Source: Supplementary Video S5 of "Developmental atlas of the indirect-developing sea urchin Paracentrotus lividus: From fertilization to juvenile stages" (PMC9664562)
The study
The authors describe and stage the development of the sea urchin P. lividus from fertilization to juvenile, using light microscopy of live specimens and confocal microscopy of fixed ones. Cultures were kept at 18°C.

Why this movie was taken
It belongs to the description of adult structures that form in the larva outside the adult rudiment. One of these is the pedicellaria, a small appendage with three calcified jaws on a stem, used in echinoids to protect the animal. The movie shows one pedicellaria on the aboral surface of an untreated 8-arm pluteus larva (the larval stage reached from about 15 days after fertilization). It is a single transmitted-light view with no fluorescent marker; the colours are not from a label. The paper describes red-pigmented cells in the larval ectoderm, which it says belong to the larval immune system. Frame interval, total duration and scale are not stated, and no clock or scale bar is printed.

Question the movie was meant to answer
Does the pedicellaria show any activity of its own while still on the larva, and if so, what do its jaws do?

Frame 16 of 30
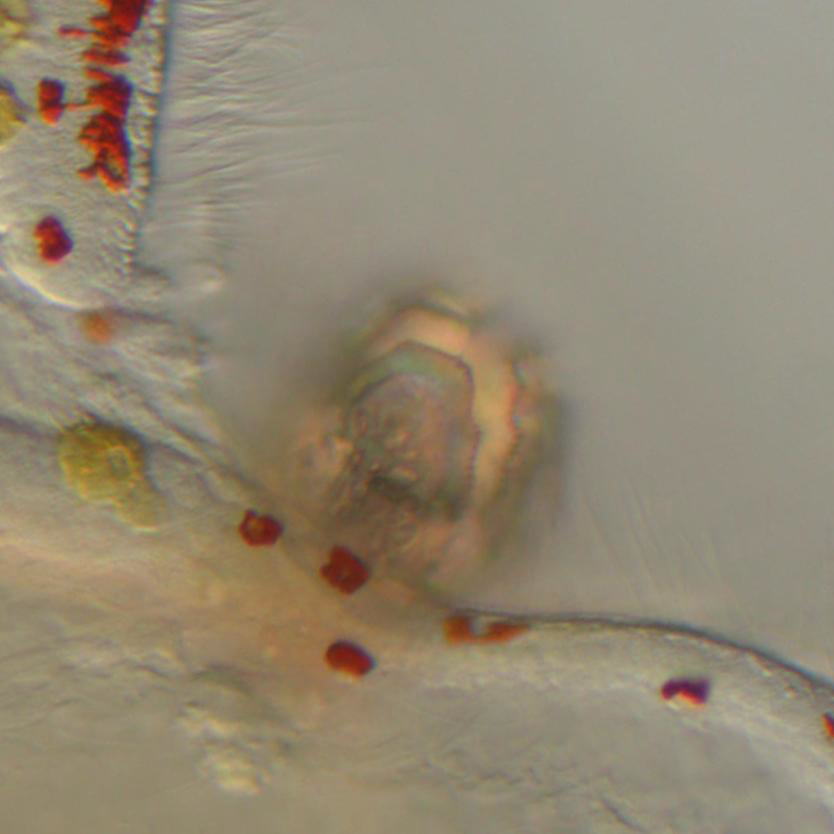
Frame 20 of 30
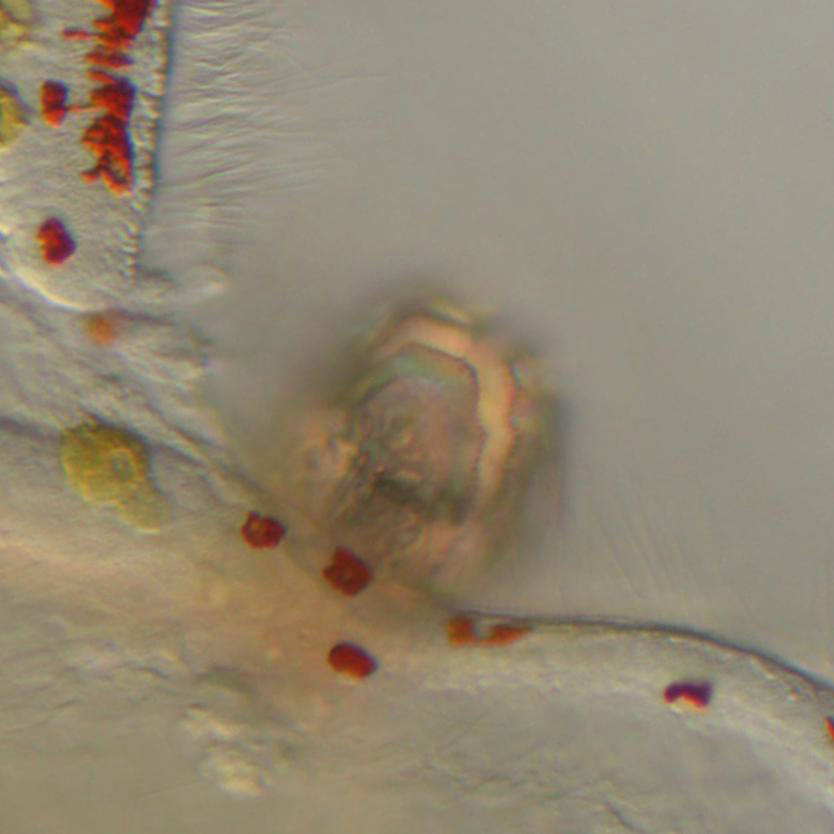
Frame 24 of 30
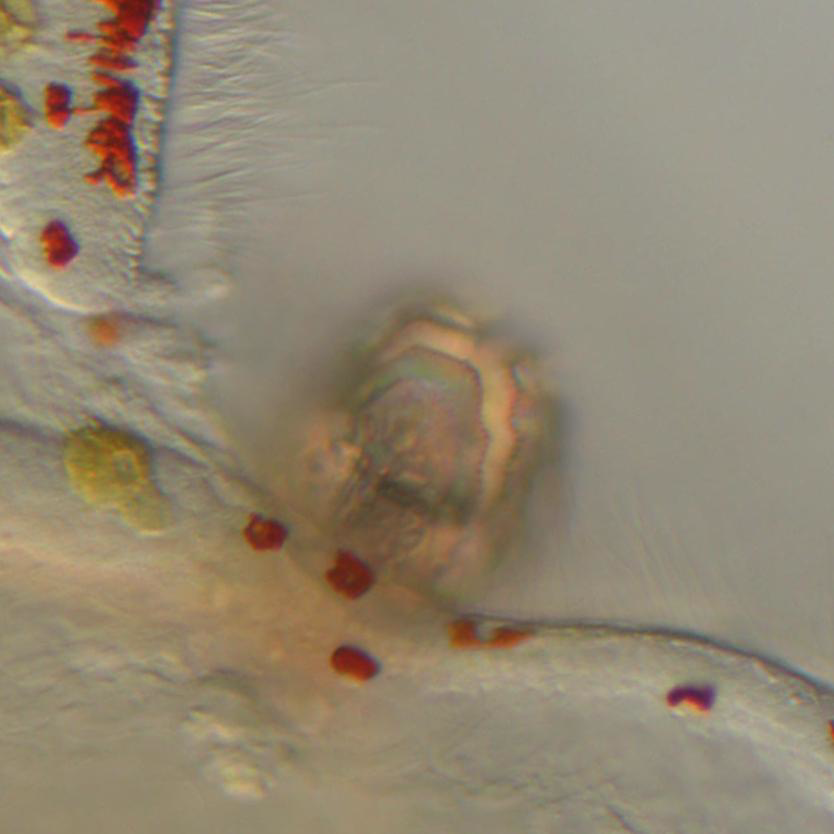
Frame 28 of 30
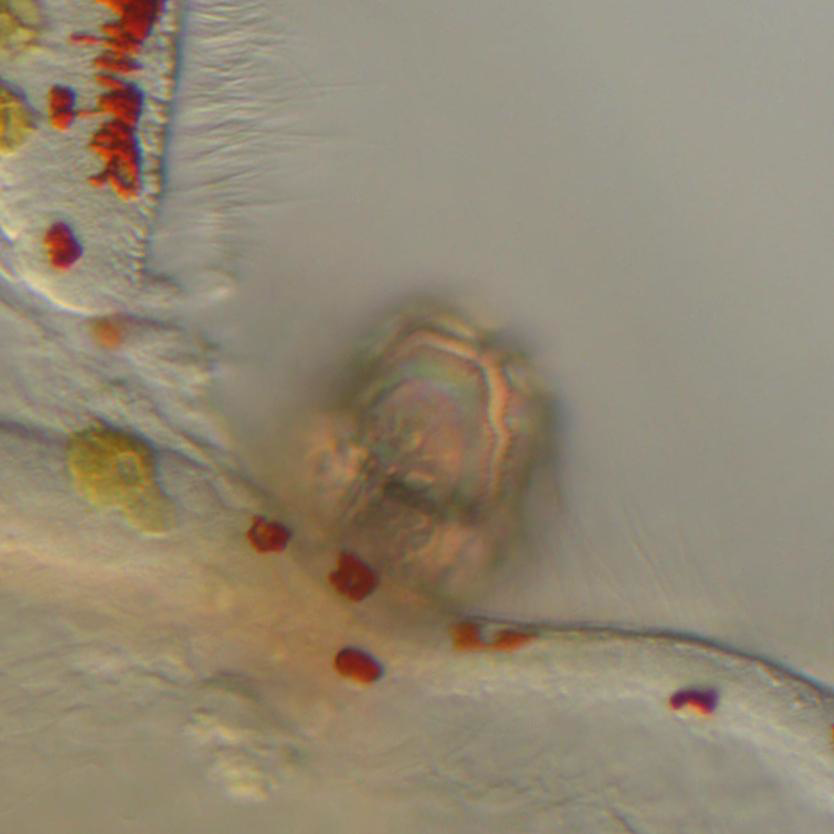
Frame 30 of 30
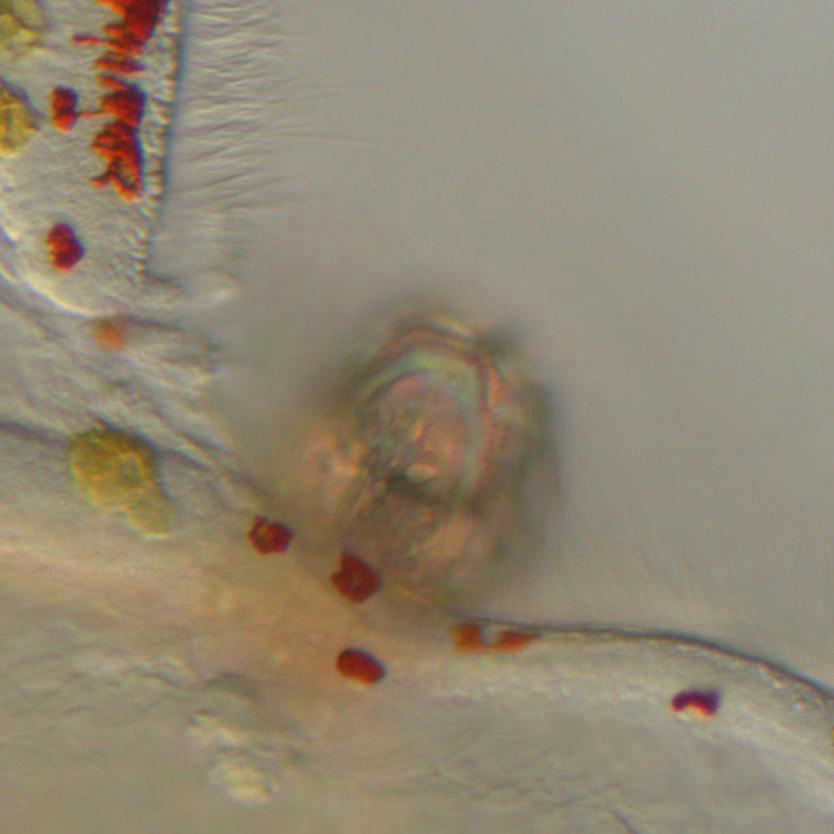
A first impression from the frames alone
Closure has separate phases: slow easing, a half-open plateau, then an abrupt renewed stroke. Seen: the gap narrows gradually through about frame 20, hardly changes to frame 27, shrinks sharply at 28 and reaches a seam by 30. The larva's smooth drift shows no matching jump at 28. Established: adult pedicellaria adductors can include both smooth and striated muscle, and echinoderm connective tissue can change stiffness under nervous control. Inference: the slow phase and hold may be tonic muscle, fading abductor tone or stiffened tissue, and the final stroke a phasic adductor burst. If so, a larval organ would already have more than one way to move or hold its jaws. Passive settling alone does not predict the late acceleration.

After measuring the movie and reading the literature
Larval sea-urchin pincer closes in uneven steps
In one short clip of one animal, the three-jawed pincer on a sea-urchin larva eases half shut, almost pauses for several frames, then abruptly shuts further, having already made two quick partial closures earlier in the clip.

The cause of this movement cannot be tested here. Telling muscle types apart from an abductor hold, or from plain tissue elasticity, needs muscle staining, drug treatment, a time base and more animals. What follows concerns one closing sequence of one pedicellaria on one pluteus.

The kinematics are real. The gap between near jaw and partners falls from 11514 px at frame 13 to 4572 at 20, creeps to 3909 at 27, then drops to 1740, 820 and 523. Without any threshold, image change in the organ is close to that of the still body during frames 19-27 (2.00-2.14 against about 2) and jumps to 5.15 at frame 28. Brightness and focus are steady.

Three details temper the first reader's account. Abrupt narrowing happens three times, at frames 6, 11 and 28, and two of these precede the chosen window. The larva does jump at 28: its sideways step doubles nearby and is 1.6 times baseline at the distant arm. And suddenness is partly a matter of measure: the far jaw's outer edge moves a steady 3, 4 and 3 px over frames 28-30, while thresholded area exaggerates the first step.

Lost frames cannot explain the stroke alone; about 25 would be needed and drift shows nothing like it. One or two remain possible.

The reading I favour, by inference and at about 55%, is ordinary pulsed adductor activity on jaws that relax toward a half-open balance. Quick strokes elsewhere in the clip support it, and the paper shows both adductors and abductors. Evidence against must be stated. From frame 14 the easing is fitted better by decay plus steady creep than by one decay (AIC 120.7 against 136.4). Frames 6 and 11 reopened, while 28 did not before the file ended. Coupling of jaw and larva, strong in frames 2-12 (r -0.79), is weak in frames 13-30 (r -0.45). A tonic hold, an abductor hold or a larva-wide jerk therefore stay open.

The source paper says that the jaws open and close and work in the larva; Figures 10, 14 and 16 are stills and give no time course. No other movie gives a usable repeat. No paper opened describes phased closing in larval pedicellariae, but the classic adult studies were out of reach. What is left as new is small: an uneven closing course, with partial openings, in one clip.

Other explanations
A. Two effectors or fibre types, tonic hold plus phasic stroke (first reader): about 15%. For: two-component slow phase, distinct stroke. Against: not required; no fibre typing of these muscles. Untested.
B. Abductor co-contraction holds the jaws half-open and is released at 28: about 15%. For: abductors exist. Against: no direct evidence; cannot be separated from the best reading here. Untested.
C. Mutable connective tissue stiffening: about 3%. Known elsewhere in echinoderms (abstracts only; not opened). Creep in gap area continues through the 'hold'. Untested.
D. Dropped or uneven frames as the full cause of the stroke: about 3%. At the late creep rate the 2169 px step would need about 25 missing frames and roughly 15 px of drift; observed about 1.4 px in x and 0.5-0.8 in y. Against this dismissal: x drift did double, area exaggerates the step, and the cilia test has too little contrast (lag 1 0.89, lag 2 about 0.84), so one or two missing frames are not excluded.
E. Larva-wide jerk, tilt or flow at 28 that moves or triggers the jaws: about 9%. For: the whole larva, including the distant arm, shifts at 28-30, and near-jaw texture also shifts slightly (0.15-0.25 px per frame). Against: the gap closes by about 10-16 px (width at y=400 and 420, frames 27 to 28) with body motion of about 1 px; focus steady.

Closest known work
Nearest opened: PMC9664562 (source; passages and three figures). Same organ and clip; reports opening and closing and both muscle sets. Left as new: only the uneven time course in one clip.
PMC5341096 (passages opened): sea-urchin larval gut has striated muscle at the oesophagus base and smooth muscle elsewhere, troponin-I in both. Same: two fibre types in a larva. Differs: no pedicellaria in the passages returned.
PMC4055376 (passages opened): pedicellariae form before settlement in various echinoids, citing Burke 1980 (Lytechinus pictus larvae, not read); no jaw motion.
PMC3465900 (passages opened): timing of pedicellaria formation; no kinematics.
PMC10381433 (passages opened): adult P. lividus pedicellariae move to chemicals, pooled with spines and tube feet; no jaw kinematics.
PMC12193733 (passages opened): venom review; no phased closing in passages returned.
Peters and Campbell 1987 and Campbell 1983 on adults were not available, so the reader's smooth-plus-striated statement for adults is unchecked and absence in print is weakly tested.

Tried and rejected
Pigment-cell tracking: a check failed on wrong coordinates; a check ran but with about 0.5 px jitter; dropped. First least-squares registration had a sign error and is void; the corrected one recovers a known 0.9, 0.4 px shift. The gap measure detects the obvious openings at frames 5 and 8. Frame misordering at 5-6 rejected by monotonic drift. Focus and brightness changes rejected. Cilia as a clock: inconclusive. Near-edge tracker and width at y=440 are unreliable or zero once the gap is nearly shut. Single-exponential account of easing plus plateau: tried, and beaten by exponential plus creep from frame 14 on. Strong jaw-larva coupling throughout: not upheld in frames 13-30 (r -0.45). The base-texture tracker gave 2.3 and 3.15 px at 29-30, which disagrees with its 0.2 px at 28 and was not used; it could be real tilt or a tracking slip.

